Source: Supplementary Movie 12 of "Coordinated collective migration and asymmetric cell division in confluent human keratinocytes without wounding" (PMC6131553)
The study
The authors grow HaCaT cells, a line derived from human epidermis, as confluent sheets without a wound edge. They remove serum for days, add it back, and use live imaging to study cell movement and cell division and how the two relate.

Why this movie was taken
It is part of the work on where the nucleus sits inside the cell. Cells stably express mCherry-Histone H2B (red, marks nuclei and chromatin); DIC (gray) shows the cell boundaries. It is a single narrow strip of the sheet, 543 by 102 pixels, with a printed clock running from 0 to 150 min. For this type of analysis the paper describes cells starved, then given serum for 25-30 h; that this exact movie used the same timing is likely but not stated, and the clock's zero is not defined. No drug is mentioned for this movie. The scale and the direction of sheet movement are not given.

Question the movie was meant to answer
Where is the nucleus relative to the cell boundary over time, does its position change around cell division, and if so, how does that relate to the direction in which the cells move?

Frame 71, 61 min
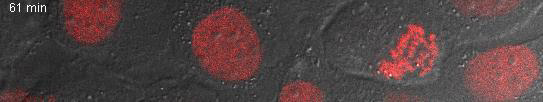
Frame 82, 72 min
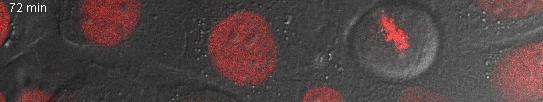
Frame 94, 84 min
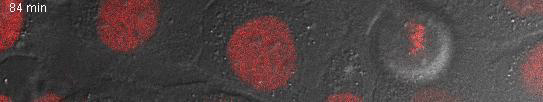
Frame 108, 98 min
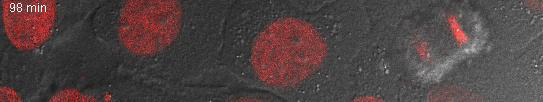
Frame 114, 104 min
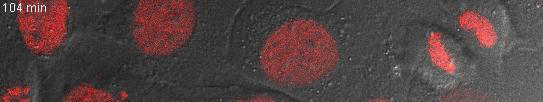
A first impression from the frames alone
Chromatin opens on the trailing side in three cells, suggesting centrosome activity behind a front-placed nucleus. The frames show a concavity facing the cell's large rear cytoplasm around rupture in all three cells whose nuclei are well seen: 56-59, 121-127 and 148-150 min. In other somatic cells, centrosomal microtubules and dynein invaginate and tear the envelope. If that holds here, at least one centrosome sits behind the nucleus relative to travel. That would be nucleus in front and centrosome behind, the opposite of the layout described in many migrating cells. The repeated side is seen; centrosome position is inference. The simpler alternative is that the front half of the chromatin is squeezed against the border, so only the rear is free to dent.

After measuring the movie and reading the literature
Dividing cells' chromatin dents at the rear
In three of three readable cells of this moving skin-cell sheet, chromatin caves in on the side facing away from travel as division starts, a pattern the source paper already reports, counts and links to the spindle poles.

Two tests the claim needs are missing. This movie has no centrosome marker, so centrosome position in these cells cannot be tested. And the whole image moves right about as fast as the nuclei (2.0 px per frame), so pixels alone cannot tell sheet travel from stage drift; rightward travel rests on the authors' arrow on their kymograph of this movie.

With that said, as these keratinocytes enter mitosis, chromatin caves in on one side, and in 3 of 3 scorable cells that side faces away from travel. A fourth mitotic cell is at the frame edge. Dents of 15, 23 and 26 px appear at 58, 121 and 149 min; one interphase nucleus never exceeds 8.9 px over 115 frames. The dent lies more than 90 degrees from travel in 13 of 15 frames, or 12 of 15 by a second angle. The exceptions, and the sideways first frames of the third cell, are reported; that cell and the fourth are cut by the frame, so only the first cell gives a clean angle.

The first reader inferred a centrosome behind a front-placed nucleus. The source paper shows this in other HaCaT cells. It reports the invagination in over 80% of divisions and calls it the site of spindle pole activation, with tubulin images in example cells. Dents point against migration in 4 of 4 serum-stimulated experiments. Golgi sits behind the nucleus in 15 of 15 early prophase cells. Fig. 6g draws the centrosome behind the dented nucleus.

In Movie 13, 17 of 17 author arrows that I detected point against the marked migration, though my own tissue shift there was too small to confirm that direction. Untreated Movie 14 gave too few arrows to test, and its published montage leans up-right by eye, so it is not a perfectly random control. Movie 15 has a cleft without a known travel direction.

What is seen is a rear-facing dent in three cells. What is untested is its cause. Squeezing against the front border may contribute; nothing I read separates it from microtubule pulling, and a search of the paper for dynein returned nothing. The nearest other paper I opened covers dynein and kinesin-1 in centrosome position at mitotic entry.

The observation is real and the reading is supported, but both are central results of the source paper. Little is left as new, so interest is low.

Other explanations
1. Squeezing: the nucleus is pressed to the front border, so only the rear can dent. For: the front border is close in 3 of 3 cells, and the paper says the U forms in close conjunction with the boundary. Against as sole cause: spindle poles sit in the dent. As sole cause about 0.1; as a contributor open, because nothing I read separates the two.
2. Segmentation, edge or focus artefact. For: two of three cells are cut by the frame, and the angles there start sideways. Against: visible in raw frames, and onset depth 15-26 px against at most 8.9 px in one control nucleus. About 0.02.
3. Chance side in three cells. Against: the paper's larger samples agree. About 0.02.
4. Rightward motion is stage drift, so 'rear' is wrong. For: the whole image moves at nearly nuclear speed. Against: the authors mark migration as rightward. About 0.03.

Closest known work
PMC6131553 (source, opened): nearest. Same observation, same movie, same centrosome-behind-nucleus reading, with larger samples and tubulin/Golgi markers. Left as new: only the untested dynein-pulling cause.
PMC2850381 (opened at passages): BICD2, dynein and kinesin-1 set centrosome and nuclear position at mitotic entry; same general machinery; the passages I read do not deal with migration direction or a rear dent.
PMC8014196 (opened; only the reference list returned): cites Beaudouin 2002, 'Nuclear envelope breakdown proceeds by microtubule-induced tearing of the lamina', which I did not open.
PMC10338514 (abstract only, not opened): inward nuclear shape fluctuations in late G2/early prophase.
PMC7290758 (abstract only, not opened): Golgi-centrosome association through the cell cycle.

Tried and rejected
First hull-defect segmentations broke up on granular chromatin and gave scattered angles and false dents (up to 10 px in the control, 19 px in the third cell before mitosis); replaced by stronger smoothing and hole filling. With that version the third cell still read 7.8 px median, 13 px maximum over f112-128 when tracked from f112, though 1.0-1.4 px at f124-129; its early frames are edge-cut, so I use f124 onward as baseline. Second control nucleus lost. Drift test run on the second pass: it cannot separate sheet from stage motion. Movie 14 arrows too few to test. Lower-left cell not scorable.

